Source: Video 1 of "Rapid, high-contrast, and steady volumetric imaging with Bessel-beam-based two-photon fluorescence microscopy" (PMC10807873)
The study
The authors build a two-photon fluorescence microscope that can switch between a Gaussian focus (thin optical section) and a Bessel focus (extended depth of focus), and compare the two in blood vessels of live mouse brain and live transgenic zebrafish.

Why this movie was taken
It is the Gaussian-focus image time series of zebrafish vessels, to be compared with the Bessel one. The fish is Tg(kdrl:EGFP), with EGFP (green) labelling the cells of the vessel wall; it is alive, anaesthetised with tricaine and mounted in 1% low-melting-point agarose. Excitation is at 920 nm. Single panel, 10 frames; the printed clock runs from 0.000 to 6.444 s, so about 0.7 s per frame. Scale bar 10 µm. Age and body region are not stated.

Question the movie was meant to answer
How stable or variable are the position, visible detail and fluorescence of the vessels from frame to frame when imaged with a Gaussian focus?

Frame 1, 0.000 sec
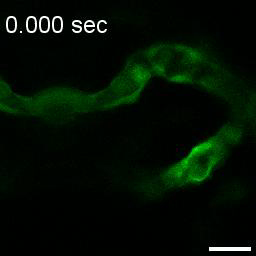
Endothelial cells here form narrow vessels, each cell a thin curved sheet joined to its neighbours around a blood-filled lumen. The kdrl promoter, from a VEGF receptor gene, drives EGFP in these cells, while plasma and blood cells are unlabelled. The signal therefore reports where endothelial cytoplasm lies and how thick it is, not flow itself.

In the plane now, bright walls flank a darker lumen in the upper arch and in the lower limb, where the wall curves around a small dark pocket. The vessel is about 5–9 µm wide, capillary-sized. Its brightest patches are probably thicker cell bodies around nuclei or overlapping cell edges, and the thin lines are flattened cytoplasm seen edge-on. The faint bend between the arch's descending side and the lower limb looks like one vessel turning back. However, the companion Bessel series, which collects a greater depth, shows a broader vessel running past this point, with the arch joining or overlapping it and the narrower lower limb reaching its side. The bend is therefore more likely a junction or crossing lying mostly outside the thin Gaussian section than a simple loop.

In zebrafish the heart usually beats two to three times a second (PMC8533103), so each 0.7 s frame interval spans one or more beats. Pulsing pressure, blood cells squeezing past or residual body movement could each shift the wall within the plane or through it. One frame cannot show whether blood is flowing.

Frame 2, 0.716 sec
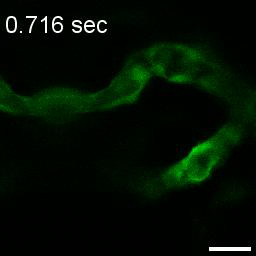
The endothelial vessel is essentially unchanged over this 0.7 s. The arch, the swollen segment before it and the pocket in the lower limb keep their course, and the lower limb's outer edges stay within about a tenth of a micrometre. No wall segment visibly dilates or collapses, so any pressure pulse here is either very small or missed by sampling roughly once per heartbeat or slower.

EGFP signal is also nearly constant. The wall of the lower pocket away from the arch looks slightly softer and a few percent dimmer at its peak, but this is close to the noise, and the arch's bright patches and swollen segment show no change that stands out from it. Endothelial cells would not be expected to reshape in under a second, and EGFP content should be constant. This quiet interval therefore sets a baseline: photon noise alone makes thin walls look a little sharper or softer from one frame to the next, and only larger changes should be read as movement of the wall.

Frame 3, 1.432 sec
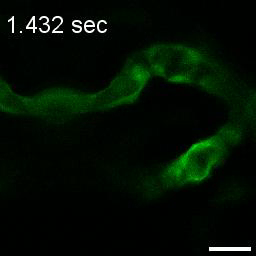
The endothelial wall of the lower limb bows outward. Along several micrometres beside the pocket, the band of cytoplasm facing the arch shifts toward the arch by about 0.5–0.9 µm, far more than its usual scatter of about 0.03 µm, and becomes a narrower, crisper curve. The opposite wall moves in the same direction by only 0.1–0.2 µm. The limb's outer width there therefore grows from about 7.6 to 8.1 µm, the gap between its walls widens by about a tenth, and the dark interior opens toward the bend.

The arch and swollen segment stay put, and walls on opposite sides of the limb, scanned on the same lines, move by different amounts. A sideways jolt of the whole tissue would have carried both walls together, so this is a local, uneven displacement. A pressure pulse or a blood cell pushing the wall out could do this in under a second. A tilt or depth shift could also bring a wider level of the limb into the thin Gaussian section. Blood is unlabelled, so the cause is not visible, and remodelling of the cells would be too slow.

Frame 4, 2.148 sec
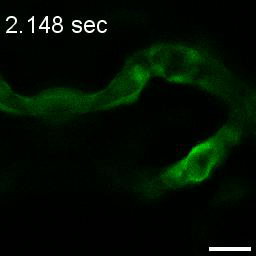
The endothelial wall of the lower limb returns to where it was, within about 0.1 µm along most of its length. The band of cytoplasm facing the arch moves back inward and is broad again, the limb's outer width falls from about 8.1 back to 7.5–7.6 µm, and the dark interior shrinks. The outward bow was therefore a single brief excursion, over in less than about 1.4 s. Such quick, complete recovery fits an elastic wall pushed out for a moment, or a short shift of the focal level, and rules out lasting dilation or remodelling.

Now the arch changes instead. The bright patch on its outer wall, where it begins to descend, dims by about 9%, the neighbouring lumen darkens, and the inner wall of the descending side dims by about 11%. The rest of the vessel holds its brightness, with the swollen segment unchanged beyond noise, so neither laser power nor EGFP loss explains it. The arch wall probably moved slightly relative to the thin section, perhaps with the heartbeat or passing blood cells, but one step cannot show a rhythm.

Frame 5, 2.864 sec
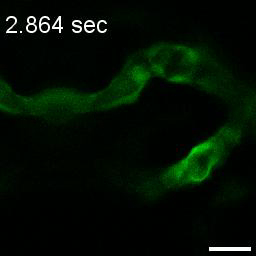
The arch's endothelial wall now shows the main change. The bright patch on its outer side, where it begins to descend, rebounds by about 20% after dimming in the last frame, and the lumen beside it fills with more signal. The inner wall of the descending side stays dim, so neighbouring parts of one vessel respond differently. The arch keeps its course.

Bleaching or a rise in EGFP could not brighten one patch this quickly while its neighbour dims. A thick, curved band of cytoplasm moving slightly into the section fits better, carried by a small tilt, a depth shift or local flexing of the arch wall.

The lower limb is quiet after its brief outward bow: both walls lie within about 0.05 µm of their last positions across the pocket, and the pocket keeps its size. The swollen segment also holds its shape and brightness, with edge differences no larger than noise. Movement large enough to affect the arch therefore does not visibly reach the rest of the vessel, which argues against a uniform shift of the whole tissue.

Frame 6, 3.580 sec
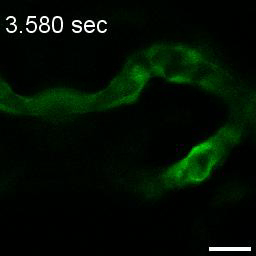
The section now catches more of the endothelial wall on the arch's descending side. The inner wall there brightens by nearly 30%, and a thin outer wall line appears opposite it and can be followed toward the bend, so the space between them reads as a lumen. That space does not itself lose signal; the walls around it have become clearer. A lumen is unlikely to have opened in 0.7 s, and this view suits a tube already there whose walls have moved into the thin section.

At the same time the bright patch on the arch's outer wall dims by about 10%, reversing about half of its last gain. Opposite changes only a few micrometres apart fit a slight tilt or flexing of the arch, with one part of the wall entering focus as another leaves it. Heartbeat or passing blood cells could drive this, but neither is visible.

The lower limb's walls stay in place and the swollen segment does not change beyond noise, so the movement remains confined to the arch and its descending side. No steady EGFP loss is evident.

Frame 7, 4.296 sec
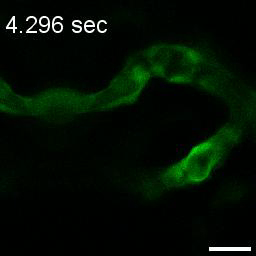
The arch's endothelial wall swings back. The bright patch on its outer side gains about 10%, while the inner wall on the descending side loses about 11% and the thin outer line opposite it fades into diffuse signal. The patch has now dimmed and brightened on alternate frames since 2.148 s, which suggests repeated, reversible motion of the arch. A rhythm of about 2.1 Hz, plausible for a zebrafish heart (PMC2664803), would look like this when sampled each 0.716 s. That remains a guess, because slower motion would alias the same way and four frames are few.

The lower limb does not take part. Its wall away from the arch stays within about 0.05 µm of its usual place across the pocket, with no regular sharpening and softening, and the outward bow of 1.432 s has not recurred. The swollen segment is unchanged too. A difference between alternate scans should affect edges across the whole field, so confinement to the arch makes that explanation weaker. Course and calibre hold, so a slight tilt or flexing of the arch fits better than constriction.

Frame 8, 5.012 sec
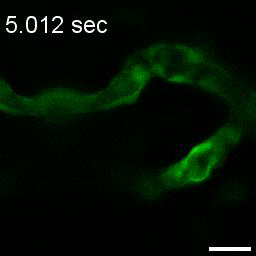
The arch's endothelial wall reverses again. The bright patch on its outer side dims by about 14%, the lumen beside it darkens, and the inner wall of the descending side brightens by about 6%. The outer wall line there is only slightly clearer and does not recover the strength it had at 3.580 s. The every-other-frame alternation therefore continues in the arch, but its size varies from swing to swing.

These opposite changes, without a clear shift in course or calibre, still favour a small tilt, depth shift or flexing of the arch wall over dilation or remodelling. Heartbeat remains a plausible driver, though slower motion sampled at this interval could give the same pattern.

The lower limb holds its position, and its small differences in wall sharpness stay within noise. The swollen segment also keeps its size and brightness. The arch may be freer to move, or its walls may simply cross the section at a steeper slope, so that the same small motion shows more there. EGFP shows no marked progressive loss.

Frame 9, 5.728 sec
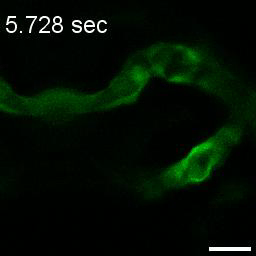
The arch's endothelial wall returns toward its appearance at 4.296 s, so the alternation there holds for another step. The bright patch on its outer side gains about 20%, the lumen beside it fills with signal, and the inner wall of the descending side dims by about 10%. The arch's course and calibre hold, which still favours a small, reversible tilt or flexing over constriction.

The faint bend beyond the descending side also dims by about 10%, which it did not do in earlier swings. The repeat is therefore not exact: more of the wall may have left the section this time, and the motion probably varies between cycles.

The lower limb stays at rest. Its two walls keep their positions across the pocket, and the wall away from the arch is no sharper than before beyond noise. Whatever moves the arch does not carry this limb with it to a visible degree, so a shift of the whole tissue fits poorly unless the limb's walls stand steeply enough to hide it. Heartbeat remains plausible but unproven, and the swollen segment keeps its size and brightness.

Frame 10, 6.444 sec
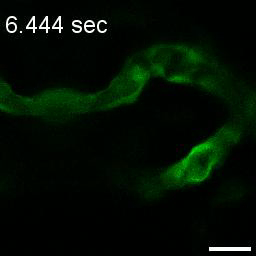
The arch's endothelial wall swings once more. The bright patch on its outer side dims by about 13% and the inner wall of the descending side brightens by about 9%, so the alternation in the arch lasts to the end of the series. The return is partial, because the thin outer line on the descending side stays indistinct. The faint bend regains the signal it lost in the last frame.

The lower limb shows no matching swing: its walls stay in place and the dark pocket keeps its size. The swollen segment is likewise steady, with edge differences near the noise. The motion is therefore local to the arch and its descending side, perhaps driven by heartbeat, although sampling every 0.716 s cannot establish the rhythm.

Over 6.4 s, the vessels kept their course, and average vessel signal fell by less than 2%. The one clear displacement was the brief outward bow of the lower limb's wall at 1.432 s, which recovered fully. The frames show no lasting remodelling, and because blood is unlabelled they do not show flow.

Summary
Endothelial cells form narrow, capillary-sized vessels about 5–9 µm wide. EGFP driven by kdrl fills their cytoplasm, so wall that is thick or cut edge-on looks bright and the unlabelled lumen dark. From 0.000 to 6.444 s, the arch, swollen segment and lower limb kept their course.

Two kinds of change stand out. At 1.432 s, the lower limb's wall facing the arch bowed outward by about 0.5–0.9 µm while the opposite wall moved only 0.1–0.2 µm, so the limb widened from about 7.6 to 8.1 µm. It recovered by 2.148 s and did not recur. From 2.148 s onward, the bright patch on the arch's outer wall dimmed and brightened on alternate frames by about 10–20%. The inner wall of the descending side changed oppositely from 3.580 s. The outer wall line there was clear at 3.580 s and weaker later. The lower limb and swollen segment did not alternate.

Pressure, a passing blood cell, tilt or a small depth shift could cause these changes. The frames show neither remodelling nor blood flow.

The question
The movie answers this for the Gaussian focus. Vessel position is stable: in nine of ten frames the lower limb's outer edges scatter by only about 0.02–0.05 µm over most of its thick part, with 1.432 s the exception. Visible detail is less stable, mostly in the arch and its descending side: compare 2.864, 3.580 and 4.296 s. Average vessel fluorescence falls by less than 2%, so bleaching is minor, while local arch patches vary by 10–30% between frames. Many fainter differences in wall sharpness are within noise. The companion Bessel series of the same region also varies most in the arch and its descending side. Because a Bessel focus is less sensitive to depth, depth shift alone may not explain the arch; the two series were not taken at the same moments, and their brightness scales differ.

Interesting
1. The swollen segment shows diffuse EGFP and no clear lumen in the Gaussian section. In the Bessel series, wall lines run straight through it and fainter signal bulges on both sides. It could be an endothelial cell body around its nucleus, or another vessel or cell crossing at a different depth. Confidence is low. A z-stack with a nuclear reporter and a plasma dye would distinguish these.

2. Bright endothelial patches persist where the vessel enters the arch and seem to divide its interior. They may be overlapping cell borders, a nuclear region, or an internal fold or pillar. That they persist is fairly certain; their identity is not. A VE-cadherin or ZO-1 reporter with volume imaging would test this.

3. The lower limb's one-sided bow is a real displacement rather than a sideways jolt, because its two walls moved by different amounts. The arch's alternation is local, which weakens scan direction as its cause. Whether heartbeat or blood cells drive either is uncertain, because 0.716 s sampling aliases the pulse and blood is dark. Fast line scans across both walls with labelled red cells and a heart recording would test it.

